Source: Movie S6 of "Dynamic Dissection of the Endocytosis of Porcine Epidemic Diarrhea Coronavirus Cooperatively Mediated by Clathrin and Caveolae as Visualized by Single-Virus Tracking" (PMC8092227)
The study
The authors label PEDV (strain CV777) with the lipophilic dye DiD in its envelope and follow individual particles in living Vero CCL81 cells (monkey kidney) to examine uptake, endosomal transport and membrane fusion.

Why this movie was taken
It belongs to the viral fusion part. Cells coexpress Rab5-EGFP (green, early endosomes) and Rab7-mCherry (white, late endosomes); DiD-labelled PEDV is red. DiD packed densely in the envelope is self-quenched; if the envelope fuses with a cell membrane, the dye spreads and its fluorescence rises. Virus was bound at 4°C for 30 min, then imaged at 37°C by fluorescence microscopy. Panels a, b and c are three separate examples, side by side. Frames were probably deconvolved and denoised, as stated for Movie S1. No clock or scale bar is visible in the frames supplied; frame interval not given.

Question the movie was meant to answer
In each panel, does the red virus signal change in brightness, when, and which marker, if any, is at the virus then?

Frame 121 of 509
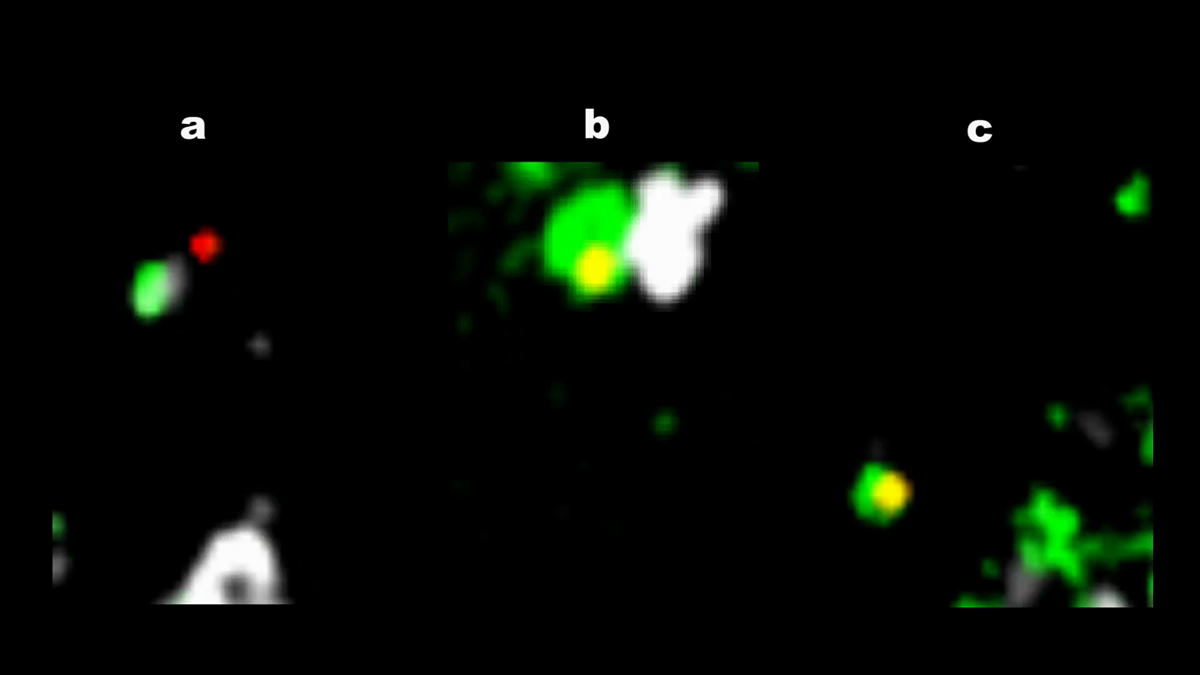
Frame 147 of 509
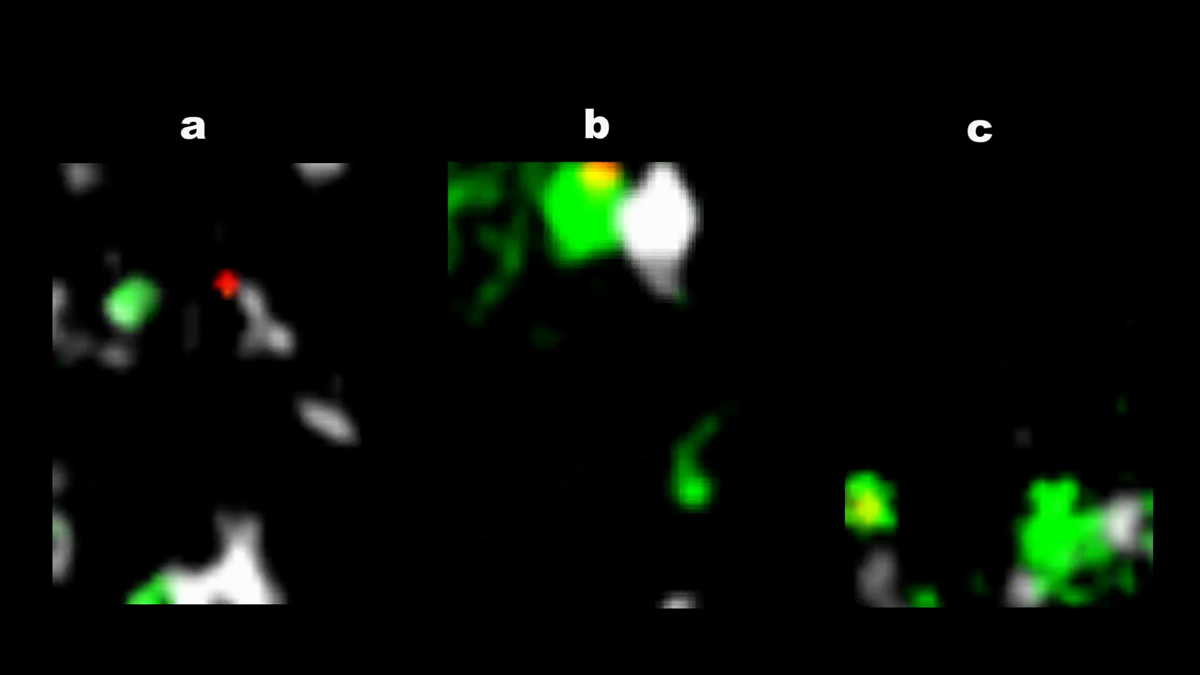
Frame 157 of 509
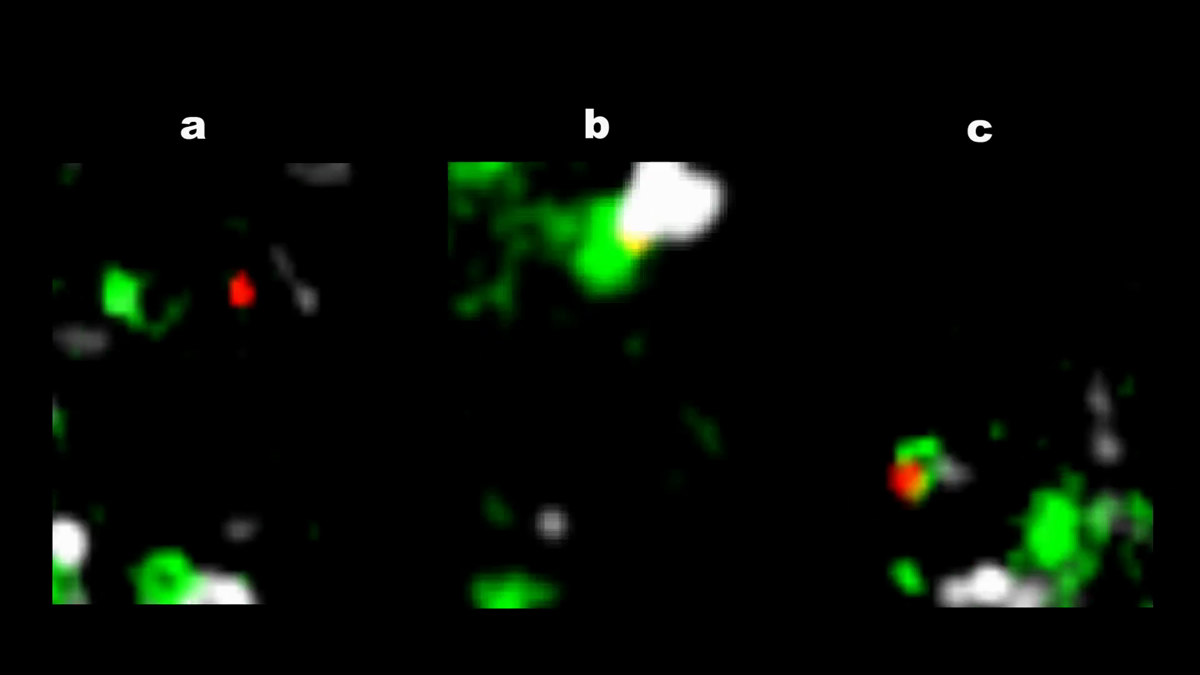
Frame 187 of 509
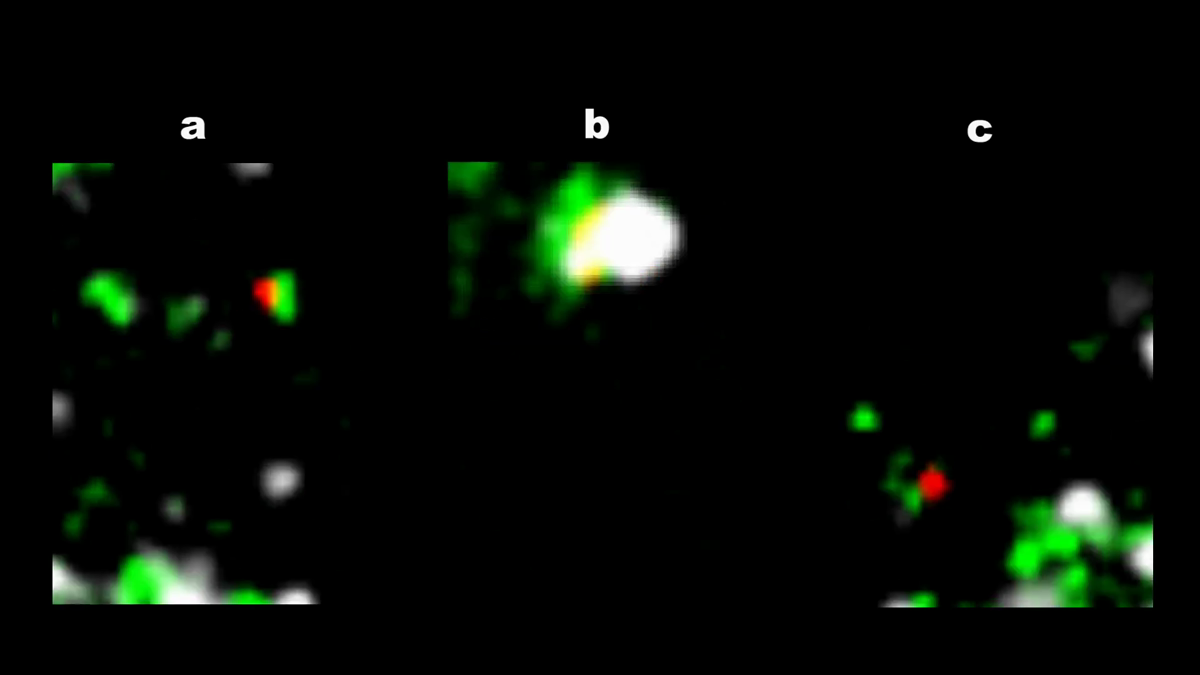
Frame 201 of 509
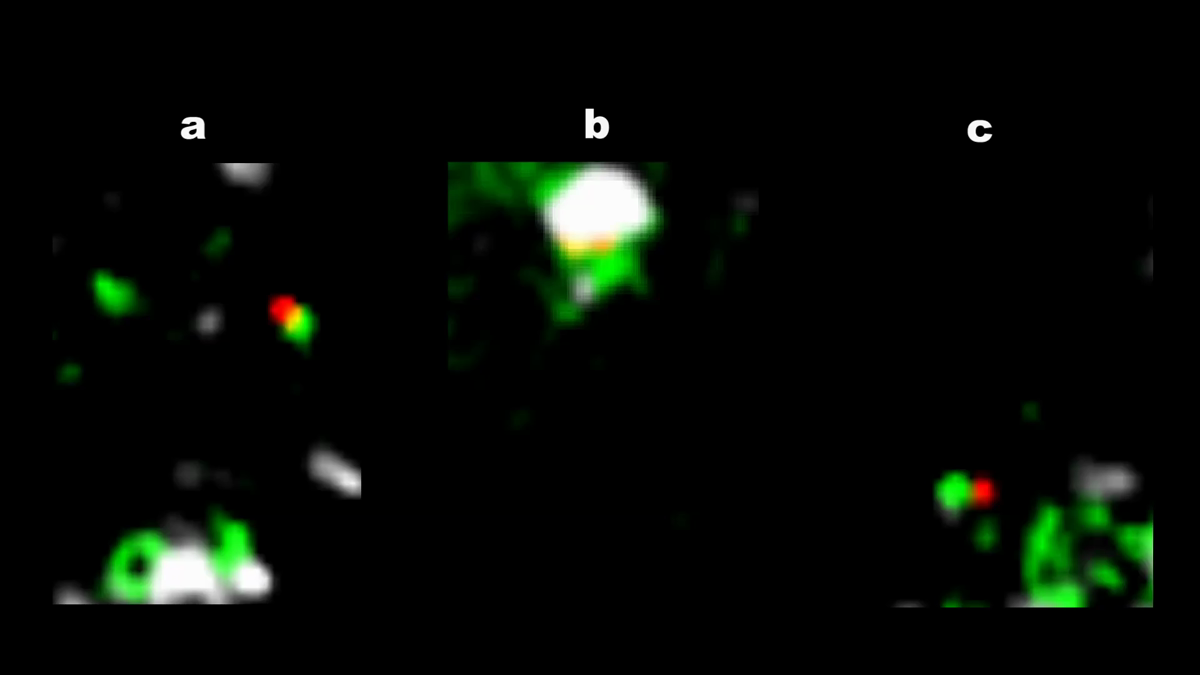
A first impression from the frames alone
DiD enlarges at an early-late endosome contact after the virus returns to that interface. Seen: the virus moves to the Rab7-facing side (157). DiD then rises between 161 and 166 to about 1.8 times its unmasked level, and at 174 it forms a broad irregular patch against Rab7. Earlier visits to the same interface (31, 131) gave no rise. Inference: fusion may happen at the contact zone, with contact alone not enough. Together with panel a, both candidate onsets involve a Rab5-associated virus touching Rab7.

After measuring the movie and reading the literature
Published virus-fusion flash beside a late endosome
In one virus particle the dye does spread suddenly while its early endosome lies against a large late-endosome body, but the paper already plots this jump, and a count of earlier contacts gives no evidence that the contact triggers it.

The contact-trigger idea fails the one test the movie allows. In panel b the virus was beside Rab7 in 17-18 of 32 images before its dye rose, so one rise during contact says almost nothing. Raw channels, pH and content release could not be tested, and S5 gave no usable control.

A coronavirus particle reports fusion when its self-quenched envelope dye spreads into an endosomal membrane. In panel b the virus sits in a Rab5 endosome that repeatedly lies against a large Rab7 body. The enlargement itself is real, in one event. Each image is held for five file frames, about 4 s by the figure's clock. With white removed, DiD area away from Rab7 is 1596 px median (maximum 1809); it is 3518 px at 166 and 1.7-1.9 times baseline in the next three images. From 186 the visible area falls to baseline or below, which looks like white covering it. Spot centres are saturated, so area is a coarse proxy.

The source paper settles whether DiD was merely hidden. Fig 11C is this event with separated channels: a small spot at 124.1 s, a large one at 128.3 s. Fig 11D plots 0.16 to 0.77 in one step, staying high. So the rise is complete by 161-165, and growth at 166 is unmasking.

Seen: the step, and Rab7 beside the virus. Inferred: lipid mixing. Untested: cause. Rab7 at the virus had risen about 24 s before DiD, which fits docking, merging or maturation. The authors call this a Rab5/Rab7 double-positive endosome (8 of 48 fusions). The movie shows two neighbouring bodies, and saturated white hides whether they share membrane. The spot's identity as a virion is also assumed; DiD/anti-N colocalization was about 36%.

Panel a adds a hint. A Rab7 body touches the virus in the image where DiD first rises and is separate in the next, though the paper calls that event Rab7-negative. My first estimate put both coincidences at 0.01-0.05. Rescored by edge gap or fixed distance, it is 0.07-0.17, on two chosen examples. I therefore lowered this idea.

The nearest independent paper, on dengue, already shows virus-carrying early endosomes gaining Rab7 by merging with Rab7 endosomes (45%), and 15% of fusions in intermediate endosomes. Retrovirus fusion there is also known. I found no paper timing fusion to contact. Scoring contact before fusion in raw channels of all 48 events would test what is left.

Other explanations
1. Only Rab7 withdrawal reveals constant DiD: about 3%. For: area is cut by white at 156-165 and from 186. Against: images 166-185 exceed every uncovered pre-onset area (maximum 1809; 2070 including contact images), and the DiD-only channel jumps.
2. Refocus: about 5%. For: Rab5 pattern changes at 166. Against: the step persists to 164 s in Fig 11D.
3. Merger with a second DiD object hidden in the Rab7 body: about 5%. Against: printed pre-onset DiD-only images show one spot. Unprinted images are unchecked.
Causes, given lipid mixing (all inferred):
4. Ordinary maturation/acidification timer, contact incidental: about 60%. For: contact in more than half of earlier images. Against/untested: no pH readout.
5. Rab5-Rab7 membrane merger precedes and permits fusion: about 25%. For: Rab7 steps up 24 s before DiD. Against: colours look like neighbouring bodies at onset; overlap unresolvable under white.

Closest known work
PMC8092227 (opened): the source; same event, called fusion in a double-positive endosome.
PMC2592694 (opened by passage): nearest independent work. Dengue DiD tracking with Rab5/Rab7: virus-carrying early endosomes gain Rab7 gradually (55%) or by merging with an existing Rab7 endosome (45%); 15% of fusions from Rab5/Rab7 intermediate endosomes. Same assay and class of event, different virus; passages read do not time fusion to the contact.
PMC4065388 (opened by passage): avian retrovirus fusion in Rab5+ and Rab5+/Rab7+ compartments, by content release; warns that Rab overexpression gives aberrantly large endosomes.
PMC2951369 (not opened; abstract opening): dengue fusion uses a late-endosome lipid.
Left as new: only the untested idea that transient contact triggers fusion.

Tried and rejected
Repeated frames: each image held 5 frames, end frozen. Masking-only and hidden second object: tested against printed Fig 11C channels. DiD tint in panel a Rab7 bodies before contact: R-B near 0 on unsaturated parts of bodies away from the virus; saturated cores unreadable. Contact coincidence of a and b: looked unlikely at first (0.011-0.05), then not once contact was rescored (0.066-0.17). S5 as contact-without-fusion control: not usable. True Rab5/Rab7 overlap: not recoverable from the saturated overlay.

